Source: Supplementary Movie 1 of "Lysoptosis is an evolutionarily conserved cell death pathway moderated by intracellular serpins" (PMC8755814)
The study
The authors compare cells with and without the cysteine protease inhibitor mSerpinb3a (mouse) or SERPINB3 (human), expose them to hypotonic stress or other death inducers, and follow their lysosomes and plasma membrane.

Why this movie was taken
It shows wild-type (mSerpinb3a+/+) epithelial cells cultured from fetal mouse intestine, kept in 100% DPBS (undiluted, isotonic saline) as the control for matching movies in 25% DPBS. Red is 10 kDa TMR-dextran, loaded for 18 h and chased for at least 4 h to mark endolysosomes. Green is Sytox Green, which stains nuclei when the plasma membrane becomes permeable. Live confocal, one field; the figure legend gives a z-series every 2 min for 1 h, which fits the 31 frames. No clock or scale bar is seen in the first and last frames. The file order and caption give Movie 1; no label in those frames confirms the genotype.

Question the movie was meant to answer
Over an hour in isotonic saline, what happens to the endolysosomal dextran signal and to plasma membrane permeability in wild-type cells?

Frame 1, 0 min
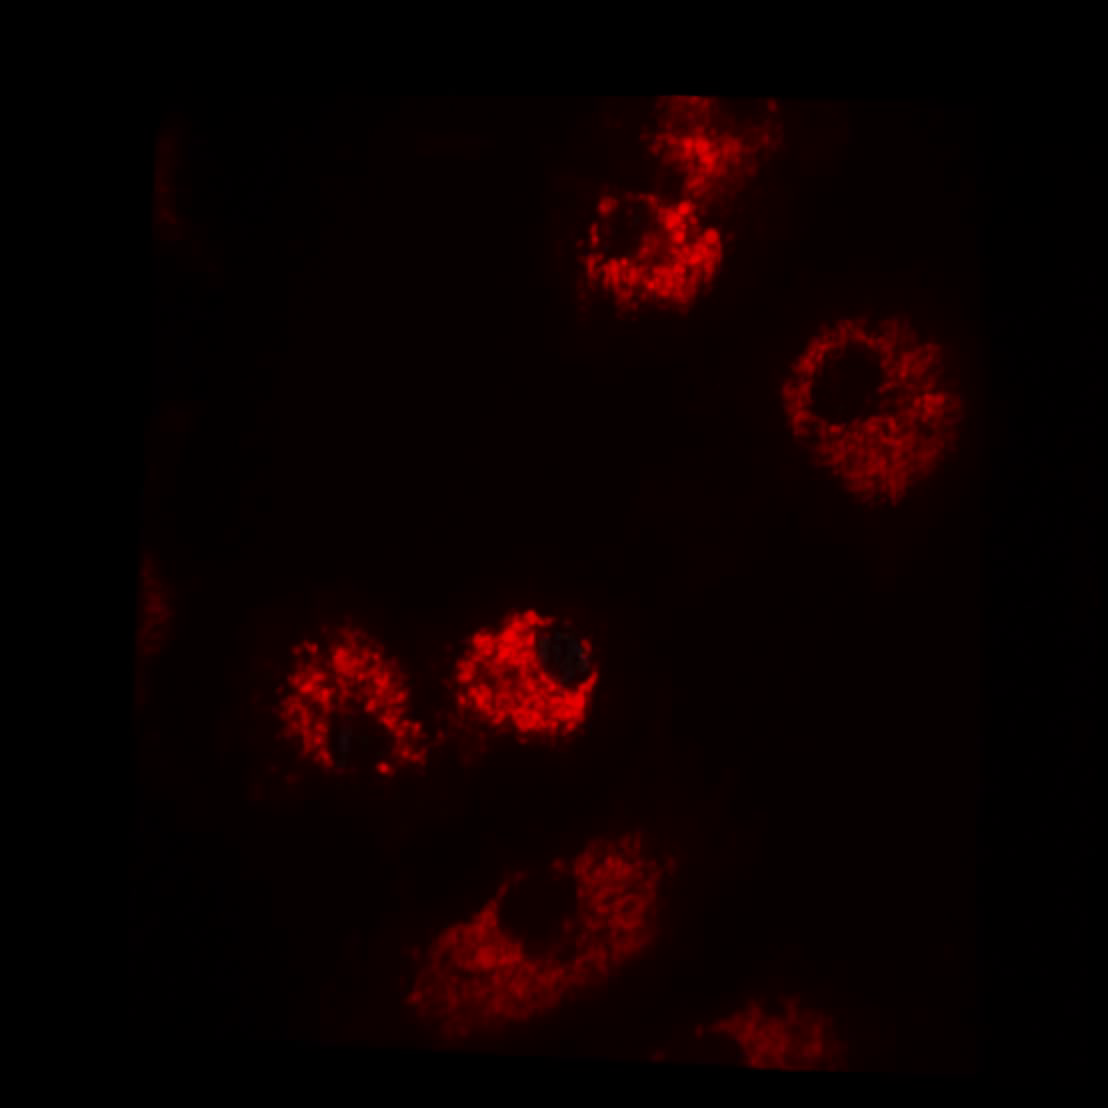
These intestinal epithelial cells have packed their endolysosomes with dextran and, at the start of the hour, appear to be holding it there. Cells take up 10 kDa dextran by fluid-phase endocytosis and, during the chase, pass it to late endosomes and lysosomes, where it stays because mammalian enzymes digest it poorly. Here it fills crowded granules, some merging into short strands, around dark nuclei that often sit off-centre. That contrast is informative: dextran this small, if released, would be expected to spread through the cytosol and could enter the nucleus through its pores. Loading differs between cells, probably reflecting differences in uptake or lysosome content, though focal depth may contribute.

The plasma membrane is the second barrier. Sytox Green should stay outside until it fails, and no nucleus is clearly stained; a trace of signal in two nuclei is too faint to count as permeabilization.

Isotonic saline should impose little net water flow, so this control tests whether both membranes hold without osmotic swelling. If lysosomes leaked, their cysteine cathepsins could attack cytosolic proteins; mSerpinb3a, expected in these wild-type cells, is the inhibitor that could restrain them. Neither it nor protease activity is visible here. DPBS also lacks amino acids and serum, so mild starvation is possible.

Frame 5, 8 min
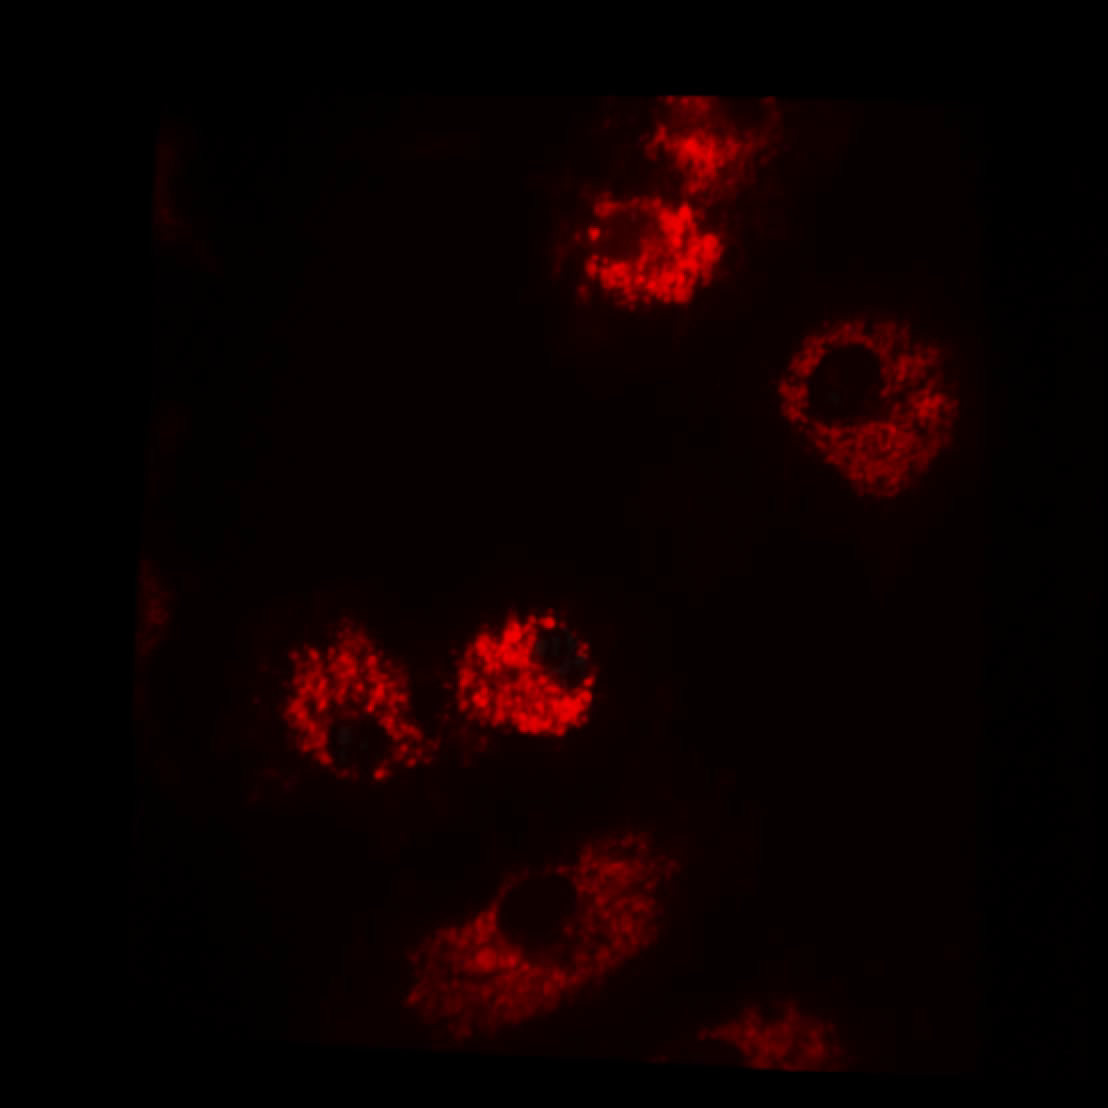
The plasma membranes still exclude Sytox Green, but one cell may already be losing some endolysosomal dextran. In the upper cell, the nucleus grows steadily hazier, reaching nearly twice its starting signal by 8 minutes, and the whole cell brightens by about a quarter, while every other well-resolved nucleus stays at its starting level. Part of the first step, between 0 and 2 minutes, coincides with sharper focus across the field, but the haze keeps rising afterwards. Dextran of this size can diffuse through nuclear pores, whose passive limit is about 20–40 kDa (PMC3814595), so slow release into the cytosol would look like this. Light from lysosomes above or below the nucleus remains possible. Most dextran in this cell, and in all the others, is still in granules, so there is no wholesale rupture.

The endolysosomes also shift. Around the off-centre nucleus of the bright central cell, a continuous rim of dextran gives way to separate granules, which would fit lysosomes carried along microtubules by dynein and kinesin, though sharper focus contributes. The traces over two nuclei have not grown into nuclear staining.

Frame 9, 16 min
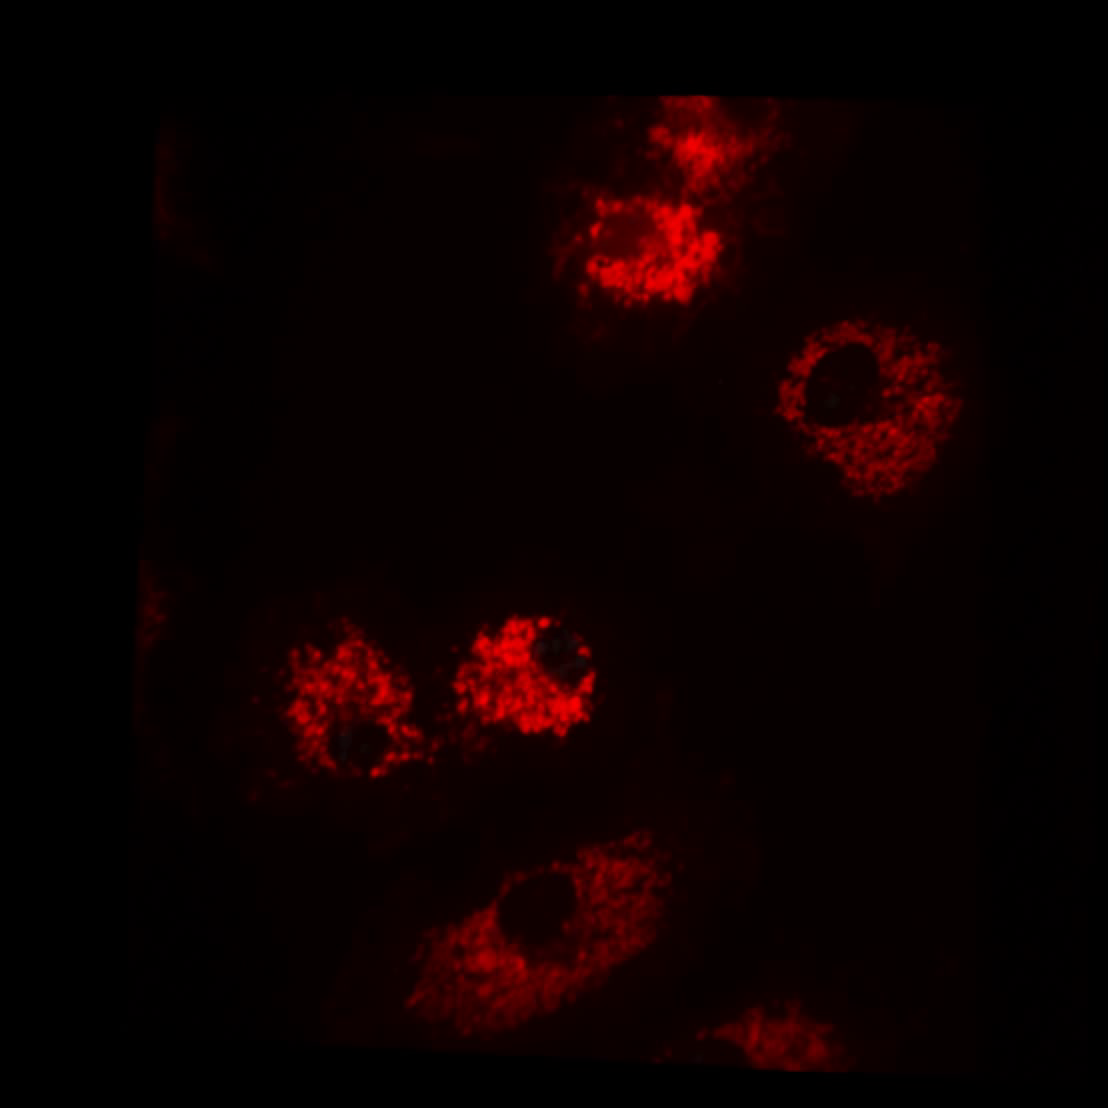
The upper cell's nucleus keeps filling with dextran signal, while the other cells hold theirs in granules. The haze rises by roughly a further third between 8 and 16 minutes and now forms an even oval that ends at the nuclear edge. A pool of freed dextran in the nucleoplasm would have that shape; out-of-focus light could add to it, but a focus change should also affect the neighbours, and the right-hand, left central and elongated cells' nuclei stay dark. The bright central cell's nucleus shows at most a trace of haze. Slow, partial leakage from some of the upper cell's lysosomes is therefore the likelier reading, with many granules still loaded.

In the elongated lower cell, a large dextran-filled body, either one swollen endolysosome or a tight cluster, keeps its place beside the nucleus, and a rupture should have emptied it. All granules blur together at 12 minutes and are distinct again by 14, which fits a brief focus change or motion. The faint nuclear traces in the two central cells do not build up, as they should if Sytox Green were entering and binding DNA.

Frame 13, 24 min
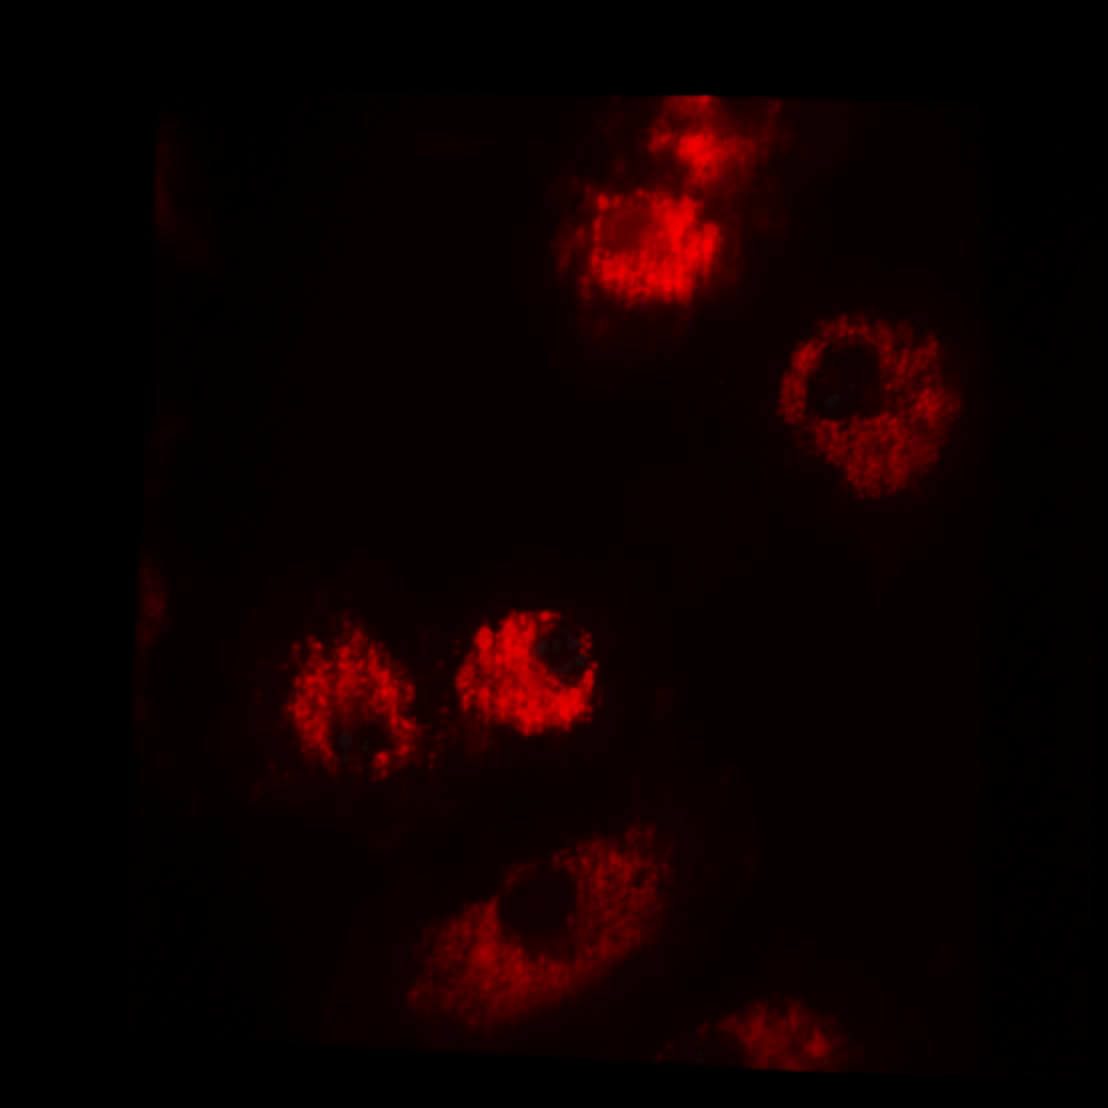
Dextran signal goes on accumulating in the upper cell's nucleus, and by 24 minutes two neighbours may be starting the same change. The upper nucleus is already brighter in the sharp view at 22 minutes than at 16, so the increase does not depend on the blurred view at 24. The left central nucleus, dark until 18 minutes, gains a first slight haze at 20–22, and the bright central one rises marginally. The right-hand nucleus stays dark under the same conditions. Such cell-by-cell timing suits gradual lysosomal leakage better than a shared optical change, although local focus and cell thickness still matter. No nucleus takes up Sytox Green, so the plasma membranes appear intact.

Granules stay distinct through 22 minutes, then smear along one direction in every cell at once at 24, which points to motion or a focus shift during acquisition. Most dextran remains in granules, and endolysosomes keep rearranging: at the edge of the bright central cell, a rounded, dextran-rich lobe stands out by 18 minutes and persists, probably clustered or fused granules. The large body in the elongated cell also stays filled.

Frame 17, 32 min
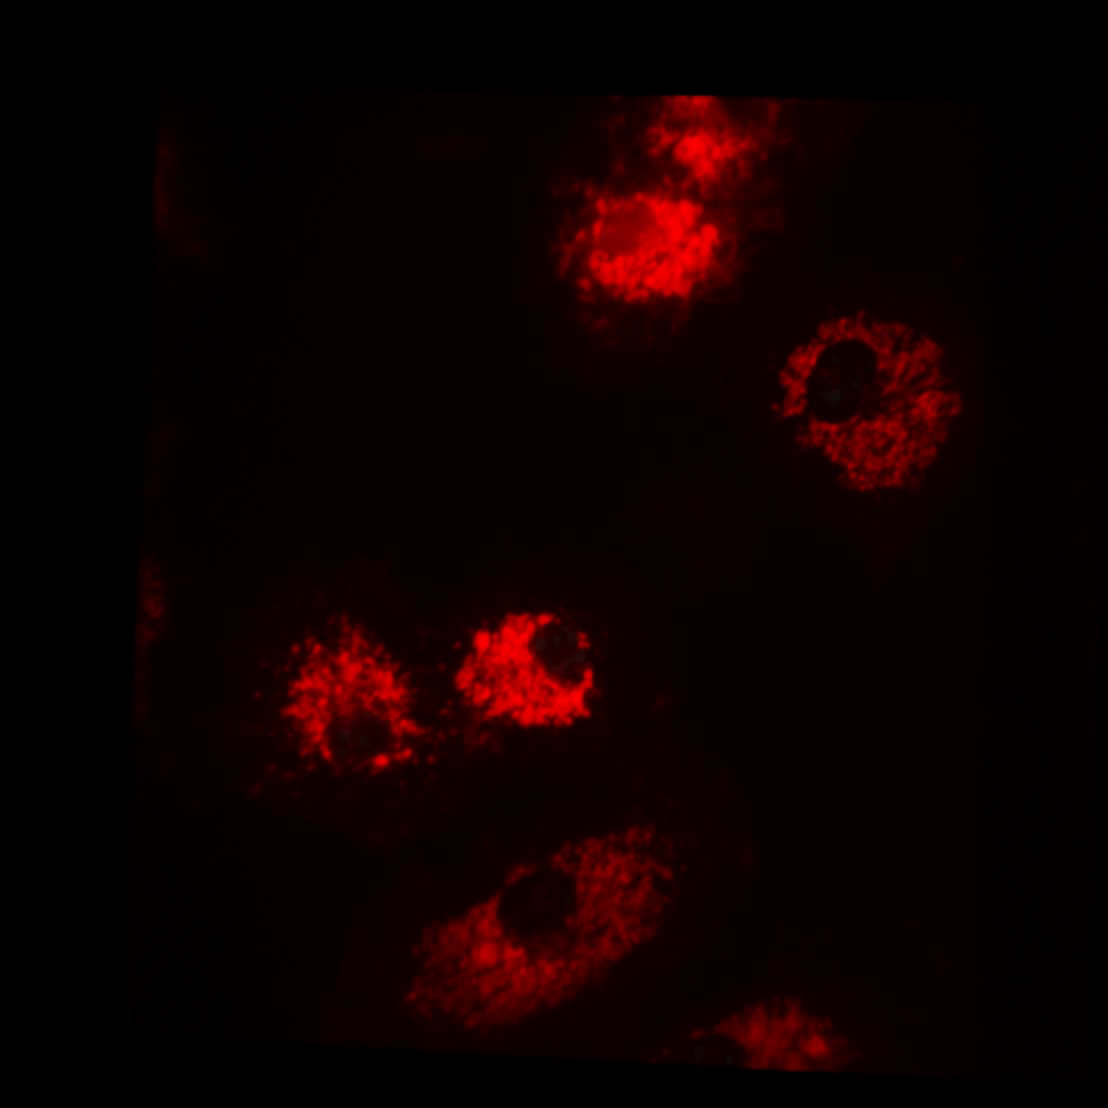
The upper cell's nucleus keeps gaining dextran signal, and the two central cells' nuclei now follow, so slow lysosomal leakage looks likely in three cells. Granules remain smeared at 26 minutes but are sharp again from 28, and in these sharp views the upper nucleus is about a third brighter than at 24, an even, well-bounded pool. The left and bright central nuclei are fainter but clearly above their earlier darkness. The upper and left central cells as a whole also brighten, which no fresh loading is expected to cause; tetramethylrhodamine quenches itself when crowded (PMC11908412), so dye diluting out of packed lysosomes could glow more. A change in cell height could contribute. The right-hand nucleus stays dark.

Most granules stay loaded: the bright central cell keeps its lobe, and the elongated cell's large body gains a distinct bright neighbour by 30 minutes, moved in or come into focus. In the right-hand cell, granules and short strands resolve, some pointing outward from the nuclear region, probably along microtubules. Even in the leaking cells, nuclei take up no clear Sytox Green, so their plasma membranes appear intact.

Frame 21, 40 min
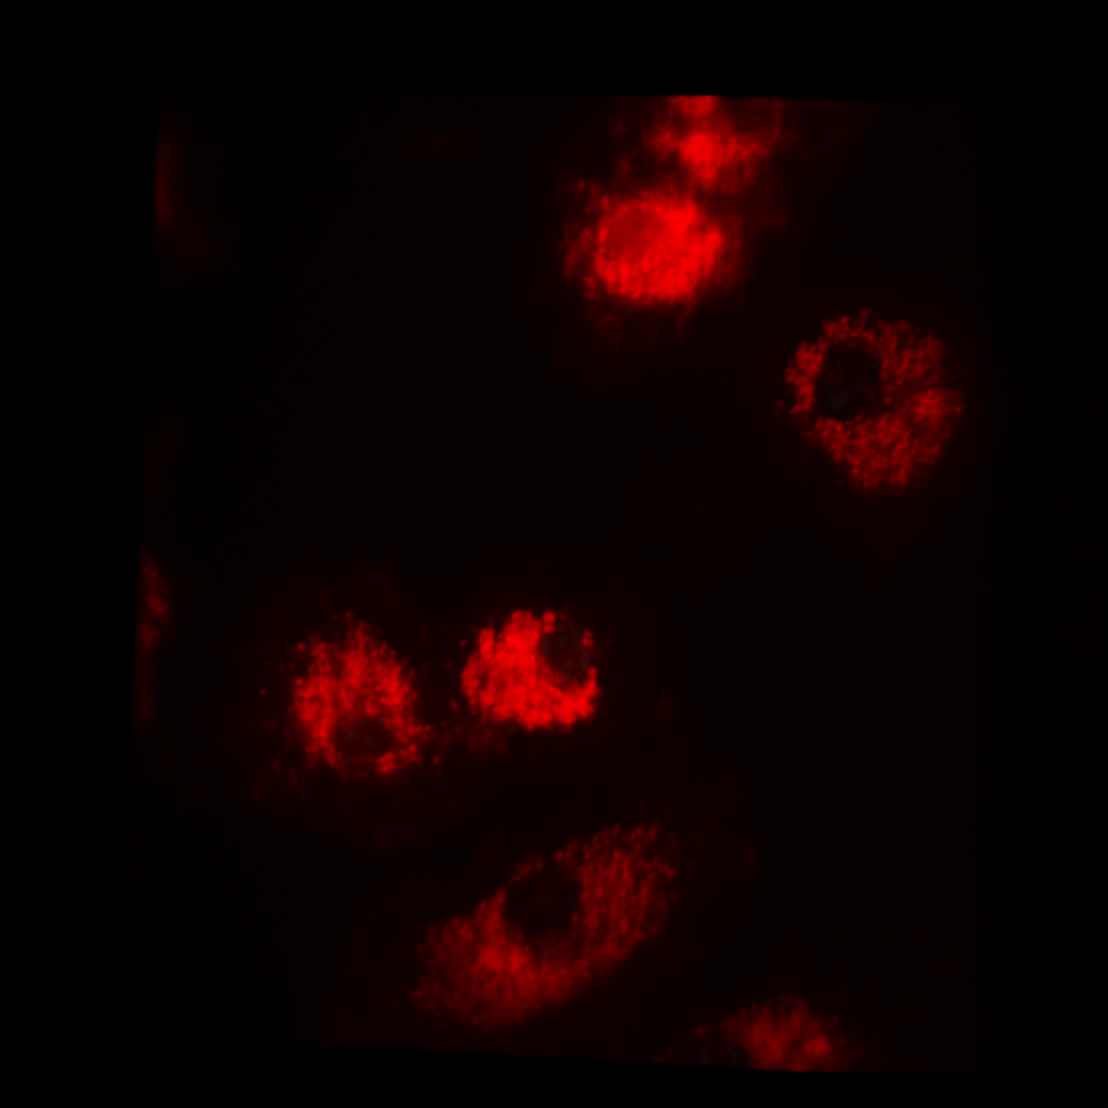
Dextran signal continues to rise in the left and bright central nuclei, while the upper nucleus approaches a plateau. Between 32 and 38 minutes, all in sharp views, the left central nucleus gains nearly half again and becomes an evenly filled disc with a distinct edge, while the upper one gains only about a tenth. Such a disc is what freed dextran entering through nuclear pores would produce. The right-hand nucleus stays dark and its granules stay sharp, so a focus change across the field is an unlikely cause. The shared directional smear returns at 40, but the rise was already clear before it.

Many granules in the leaking cells keep their dextran, so leakage is partial, perhaps from a subset of lysosomes. In the left central cell, a compact, dextran-rich body beside the nucleus at 32 and 34 minutes is replaced at 36 by a short strand along the nuclear edge, still there at 38; this could be an endolysosome stretching into a tubule or neighbouring granules lining up. The faint Sytox Green traces do not become nuclear staining, so the plasma membrane still holds in every well-resolved cell.

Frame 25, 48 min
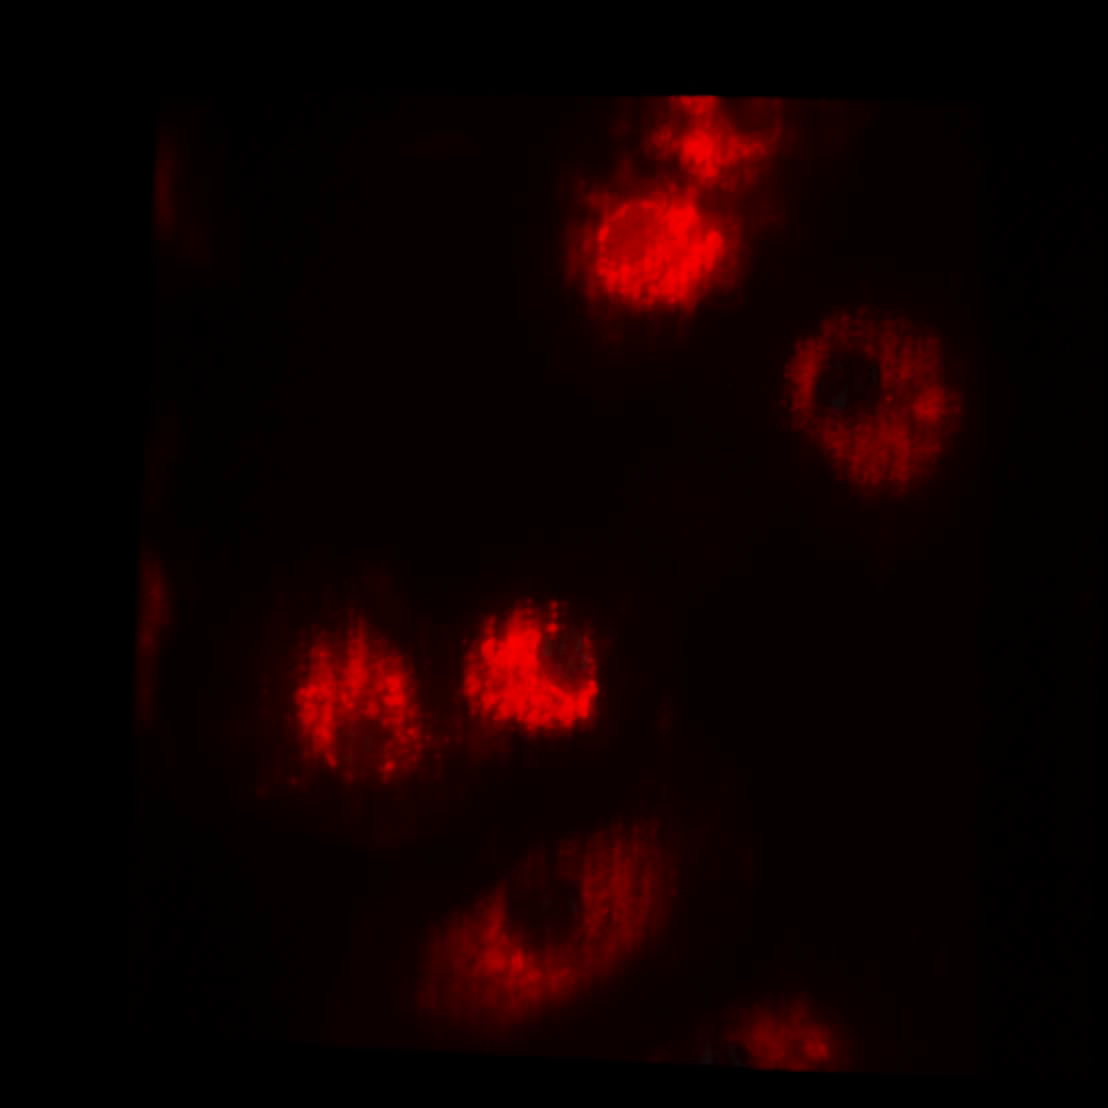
Dextran keeps building up in the two central cells' nuclei, while the upper nucleus has levelled off and the plasma membranes still exclude Sytox Green. In the sharp view at 46 minutes, the left central and bright central nuclei are clearly brighter than before 40. The upper nucleus stays near the level it had then, as expected if release has slowed or dextran has nearly evened out between cytosol and nucleus. The right-hand nucleus remains dark and the elongated cell's gains only a trace. Most cells still show discrete granules, but those of the upper and both central cells stand out less from their surroundings, which fits dextran moving from granules into a diffuse pool. The smear at 48 affects all cells together and adds no evidence of release.

In the left central cell, the strand seen at 36 resolves by 44–46 into separate granules along the nuclear edge, which favours neighbours lined up over one lasting tubule. The elongated cell's large body and its smaller neighbour are clearly separate. Faint Sytox Green traces also occur in the rounded right-hand cell's nucleus, but none builds into nuclear staining.

